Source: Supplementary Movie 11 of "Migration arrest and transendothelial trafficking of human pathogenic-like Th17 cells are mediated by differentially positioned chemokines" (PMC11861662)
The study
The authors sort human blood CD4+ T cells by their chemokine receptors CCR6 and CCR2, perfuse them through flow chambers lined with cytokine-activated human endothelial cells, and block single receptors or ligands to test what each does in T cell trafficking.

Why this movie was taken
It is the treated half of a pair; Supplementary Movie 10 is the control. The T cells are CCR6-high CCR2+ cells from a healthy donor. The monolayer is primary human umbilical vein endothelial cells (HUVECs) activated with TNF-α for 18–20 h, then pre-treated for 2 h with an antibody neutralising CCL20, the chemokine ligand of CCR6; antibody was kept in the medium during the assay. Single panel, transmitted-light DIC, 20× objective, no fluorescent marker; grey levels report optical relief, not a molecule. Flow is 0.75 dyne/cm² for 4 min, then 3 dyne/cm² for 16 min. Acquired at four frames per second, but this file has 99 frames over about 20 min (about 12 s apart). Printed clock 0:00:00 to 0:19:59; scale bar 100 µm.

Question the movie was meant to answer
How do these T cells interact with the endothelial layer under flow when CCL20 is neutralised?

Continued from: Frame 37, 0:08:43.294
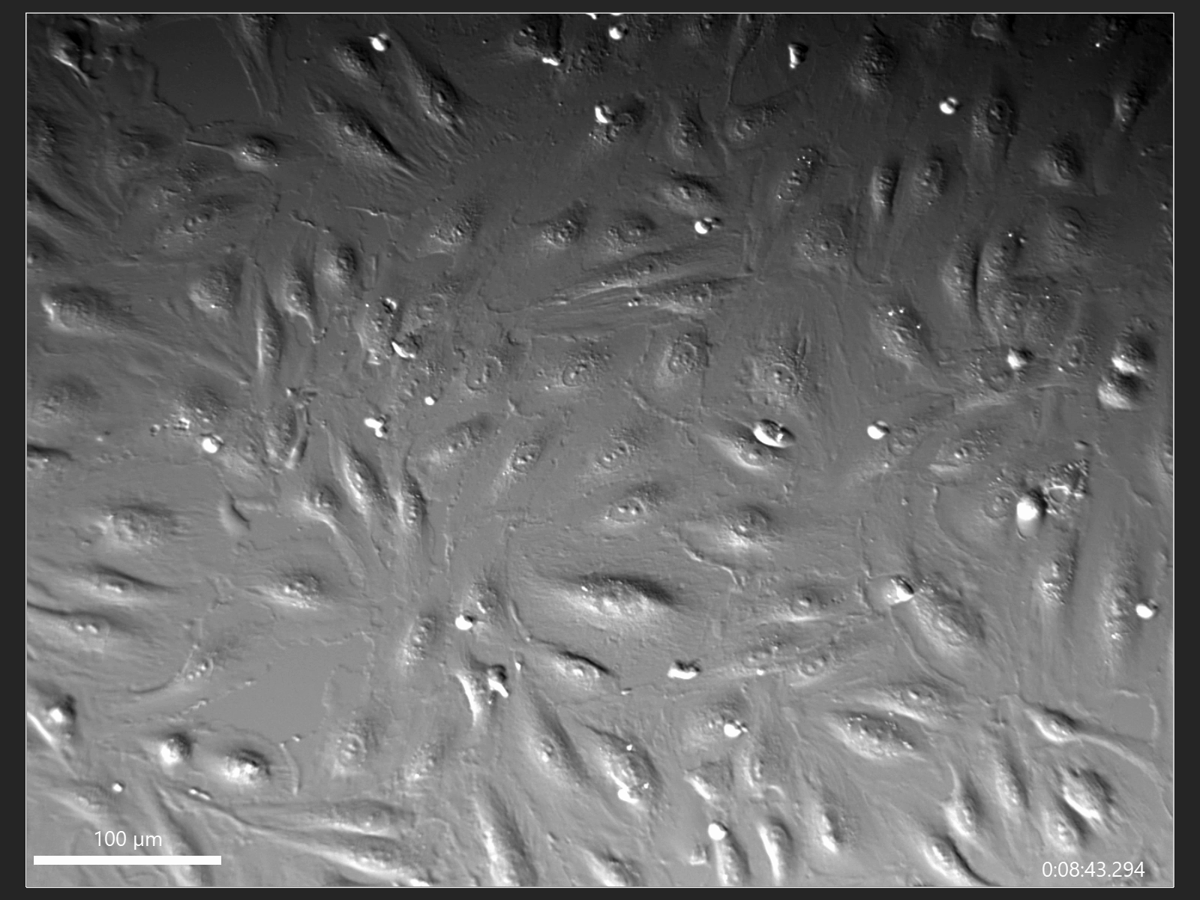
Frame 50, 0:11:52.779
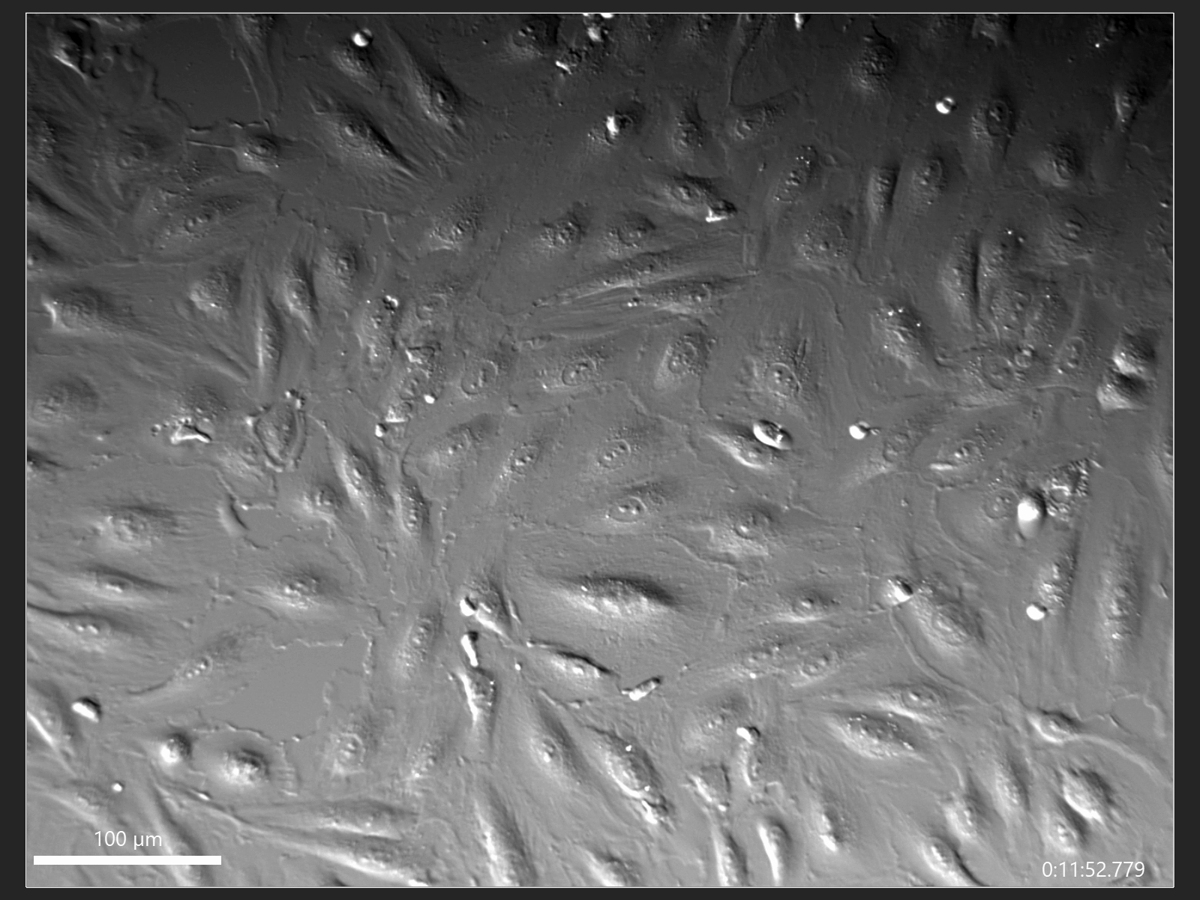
The firmly held T cells are now mostly committing to spreading and crawling, and some probably begin crossing, so CCL20 neutralisation delays or limits these steps at most. Two rounded T cells, one among the narrow endothelial cells at left and one left of the large central endothelial cell, sit still until about 9:41, then become elongated by 10:10; the first then creeps about 10 µm. The two below that endothelial cell continue steadily for about 19 and 24 µm (0.1–0.13 µm/s). Directions vary: a T cell at the lower left moves about 13 µm upstream, favouring actin-driven crawling over drag.

The T cell beside the right-hand endothelial nucleus gives the clearest sign of crossing. It stays strongly refractile until about 11:09, then its bright part shrinks within 45 s to a remnant, while a low ring about 10 µm wide appears beside it. This looks like a cell passing beneath the endothelium part by part. Two among the narrow endothelial cells left of centre also sink to low relief from about 10:10, while debris beside them stays sharp. Flattening could look similar, but in the same kind of DIC assay confocal microscopy confirmed cells beneath the monolayer (PMC5869018).

Holding still fails for some. One T cell releases after 9:12, rolls about 42 µm at roughly 1.5 µm/s and re-arrests by 9:41; another disappears over the same half-minute.

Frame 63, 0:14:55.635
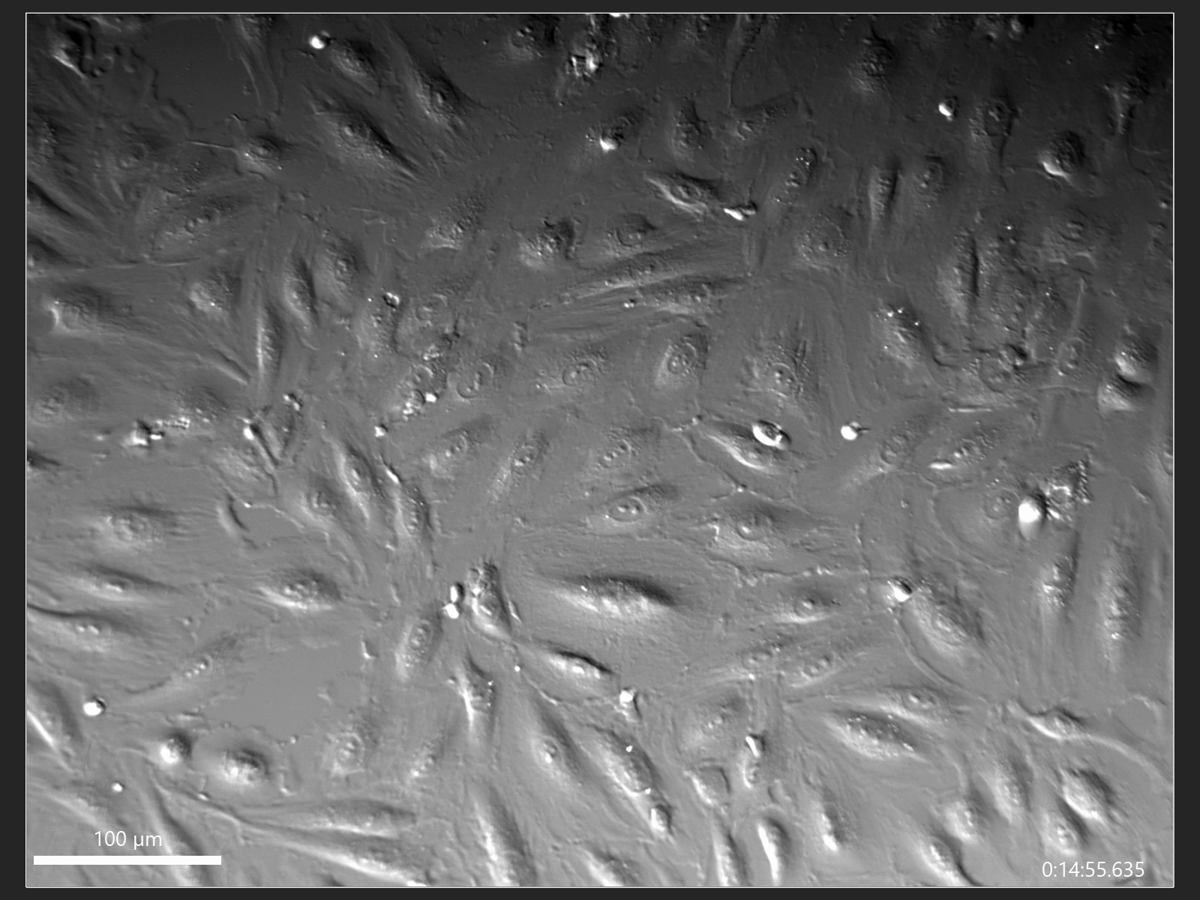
The adherent T cells are crawling and several are probably crossing, with little new capture to replace losses, so both steps continue on the CCL20-neutralised endothelium. The T cell beside the right-hand endothelial nucleus loses its last refractile part by 12:21, yet a low body remains there and reshapes. The two left of centre that had sunk to low relief keep moving, about 7 and 12 µm, while debris beside them stays sharp. Continued movement at low relief fits migration beneath the endothelium better than release.

Two more begin this change. Near the centre, an elongated T cell travels about 20 µm (0.2 µm/s) and by 13:31 touches one long held there; the held cell's bright part shrinks and is gone by 14:13, leaving low, irregular relief. The crawler below the large central endothelial cell rounds up by 14:27 above a low crescent spreading from its base, as if its front were already beneath.

Others lag. At the upper right, a T cell that stayed round since the shear step elongates by 14:55. Two rounded cells, at the upper left and right, drift about 20 µm downstream, where drag could assist; the right-hand one is gone by 14:55, probably detached. An elongated T cell near the upper middle goes about 10 µm upstream, favouring active crawling.

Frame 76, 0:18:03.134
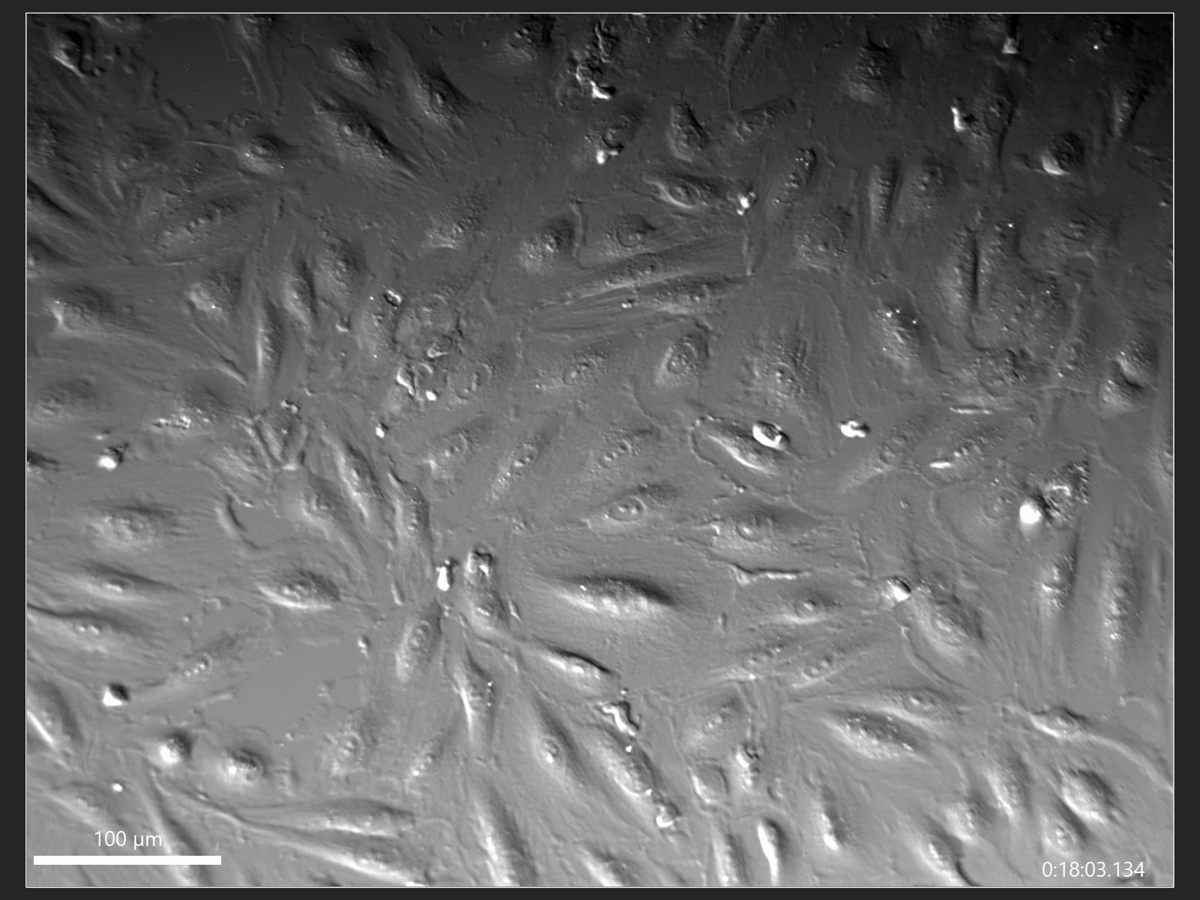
The remaining T cells are mostly polarised and changing shape, and more appear to cross, so late steps persist after almost 14 min of higher shear despite CCL20 neutralisation. At the left, one crawls about 22 µm (0.12 µm/s), while the lower-left T cell goes about 13 µm in nearly the opposite direction. Drag cannot move both ways, so actin-driven crawling is the likelier engine.

The T cell below the large central endothelial cell continues its stepwise change: its bright, rounded part dwindles and is gone by 17:05 as the low part lengthens, until by 18:03 a thin body about 25 µm long lies there. Another, over narrow endothelial cells farther downward, loses most of its relief between 15:10 and 16:06, and one beside a V-shaped endothelial fold does so over about 2 min. These are probably passing beneath the endothelium, though extreme flattening is not excluded.

Spreading also starts late: a T cell right of centre, long rounded, becomes elongated in place. Left of centre, two touching lobes, probably of one constricted T cell, become a smooth form roughly 20 µm long by 16:20, then shorten by 18:03. Adhesion remains reversible: an upper-left T cell stays through 17:33 and is gone by 18:03, more likely released than crossed.

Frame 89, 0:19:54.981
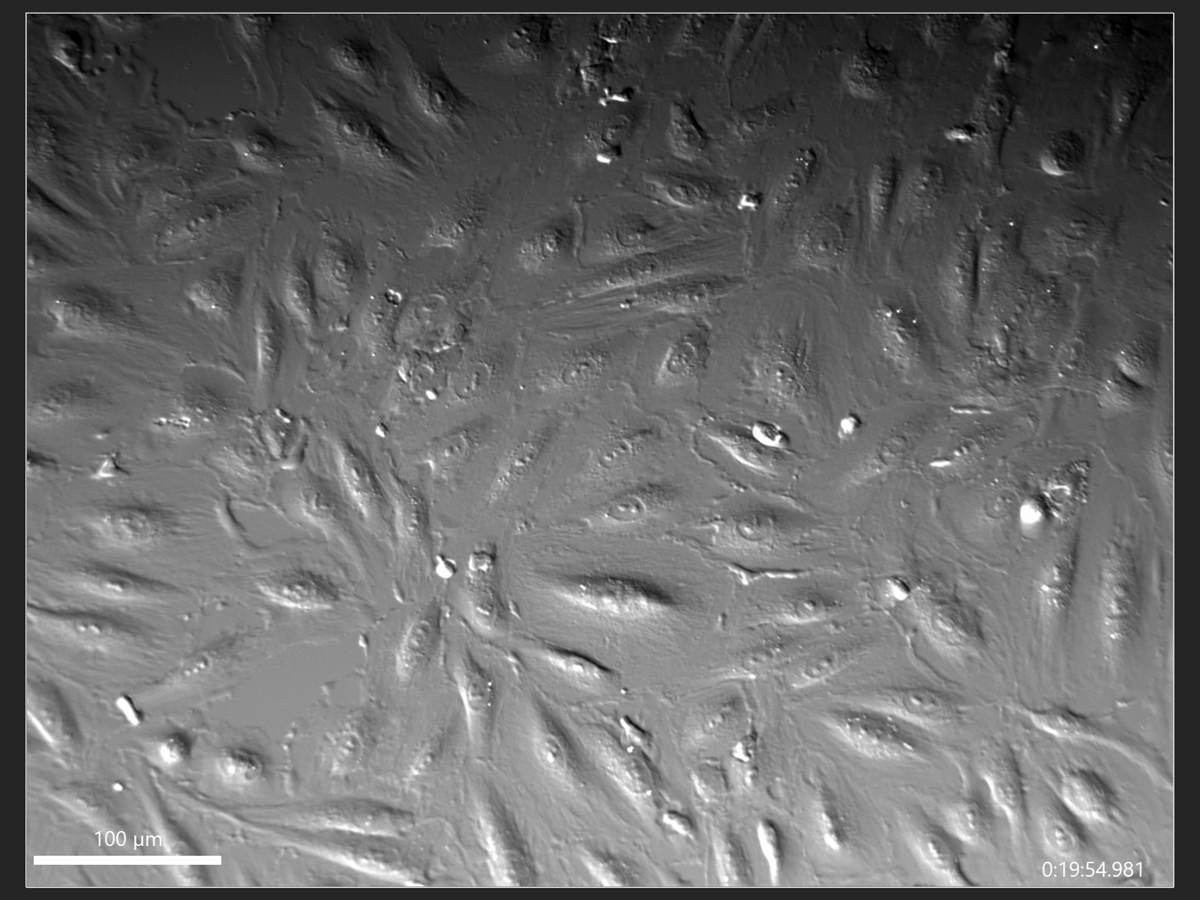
The few T cells left on the endothelium are still remodelling after nearly 16 min of higher shear, so with CCL20 neutralised the run ends with motility intact and crossing probable in a few cells. The lower-left T cell stretches from a compact body into a rod and shifts about 11 µm by 19:45, roughly 0.1 µm/s, a crawling pace. At the upper right, another changes its long axis and shifts about 10 µm.

The thin, low body below the large central endothelial cell straightens and moves about 10 µm, as a living T cell beneath the endothelium could. Polarity is reversible: the T cell right of centre that had recently elongated is compact again by 19:01, and the one beside the narrow endothelial cells contracts from about 18 to 12 µm. Actin protrusion and myosin-driven contraction probably alternate here.

The left-hand crawler becomes lobed, then low and triangular by 19:45, staying almost in place. It may be starting to cross, or only spreading. No new capture is clear. Capture, arrest and crawling all survived the block, and crossing probably did; how much each was reduced needs the control.

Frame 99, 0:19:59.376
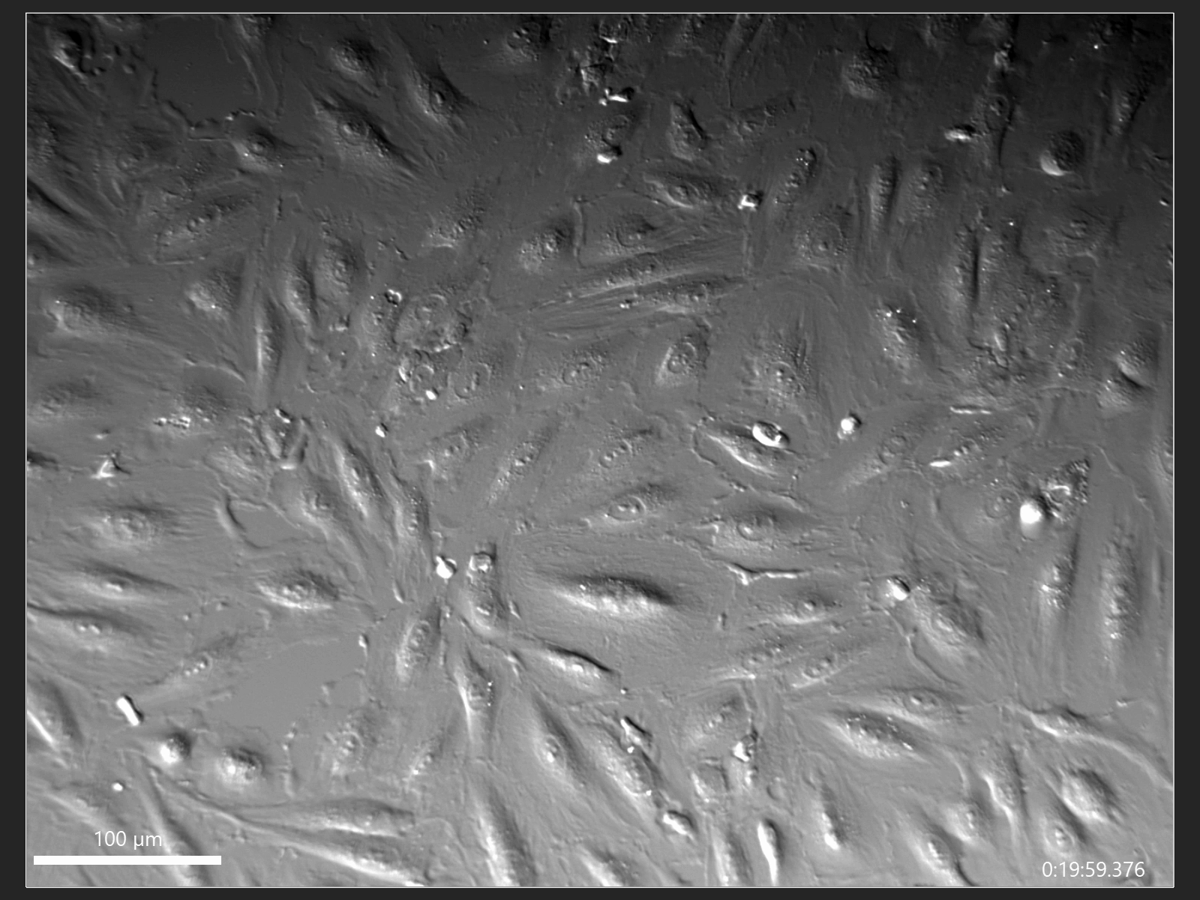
The T cells still on the endothelium stay attached and show no clear change over these last 4.4 s, so the run ends with a small, firmly held population. A cell rolling at the earlier 1–2 µm/s would have moved about 4–9 µm, and none does. Their stillness under 3 dyne/cm² fits integrin-supported adhesion that does not depend on continued CCL20 signalling, though which receptor supports it remains unknown.

This does not mean that crawling has stopped: at 0.1–0.2 µm/s a T cell would cover less than 1 µm, too little to judge here. The lower-left T cell keeps its rod shape, and the low, triangular T cell at the left keeps its outline and surface relief, so its possible crossing gains no support. At about 19:57.6 a cell streaks past near the lower edge, its trail about 80 µm long, without attaching. Cells are therefore still passing, but none is captured and none is visibly released.

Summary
TNF-α-activated endothelium slows passing T cells through short-lived bonds, probably selectin and α4 integrin–VCAM-1; activated integrins then hold them against flow. T cells passed close by from 0:28 and were being held by about 1:11. By 2:50 some rolled at about 0.5–2 µm/s, while others held within 1–2 µm. Over 40 were attached at 4:02, nearly all rounded. The shear step then exposed weak bonds: attached cells fell to about 35 by 4:17, 30 by 4:32, 25 by 5:46 and 20 by 8:43, with little new capture.

One T cell polarised early, by 2:22, and crawled upstream through the shear step. Most others changed shape only from 5:46 onwards, some near 10:00 or 14:55, and crawled at 0.1–0.25 µm/s, several across or against the flow, so drag alone cannot explain it; actin-driven movement on LFA-1–ICAM-1 is likely. From about 10:10 several lost relief part by part, and some kept moving as low bodies, probably beneath the endothelium. Roughly a dozen clear T cells remained on the layer at 19:59.

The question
Partly. With CCL20 neutralised, these T cells still roll and hold (2:50), some resist the shear rise (4:17–5:46), crawl (2:22–19:45) and probably cross (11:09–17:05). CCL20–CCR6 signalling is therefore not strictly required for these steps, provided neutralisation was complete. Adhesion is often weak: about half the T cells attached at 4:02 are gone by 8:43. In the control, Movie 10, about 7 of some 20 attached cells are already elongated at 4:05, against one or two of over 40 here, and by rough count more stay through 8:43. That fits slower or weaker arrest signalling without CCL20, but these are single fields and need replicates. In human MAIT cells in a similar assay, anti-CCL20 reduced arrest modestly, pertussis toxin results capped the expected loss at about half, and crossing depended on CCR2 (PMC5869018). CCR2 may thus support the crossings here; what supports the remaining arrest is a guess.

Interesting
Some T cells held round for minutes before elongating, near 9:41–10:10 and 14:55, whereas many control cells elongated within about 4 min. Arrest and polarisation may need separate signals, or slow accumulation of one that CCL20 normally speeds. The delay is clear; its cause is not. Blocking CCR2 or CCL2 alongside CCL20, with calcium and LFA-1 activation reporters, would test this.

Crossing looks stepwise: beside the right-hand endothelial nucleus (11:09–12:21) and below the large central endothelial cell (13:59–17:05), a shrinking bright part sits beside a growing low part. Beneath-the-layer position is probable, not proven. Labelled T cells and a junction marker in confocal sections would settle it.

T cells repeatedly gathered on one slender endothelial cell (2:36–4:02), yet most rolled off or were stripped by 4:32. It may display more selectin or VCAM-1 without enough arrest signal. Confidence is moderate to low, since chance or altered local flow could explain it. Staining the same field for E-selectin, VCAM-1 and bound chemokine would help.

Prolonged holding was reversible: the T cell on the large central endothelial cell crept, accelerated and was gone by 8:00. Integrins may deactivate without renewed chemokine signalling. The release is fairly certain; the mechanism is speculative. Comparing release rates with control, and after locking integrins active with manganese, would test it.

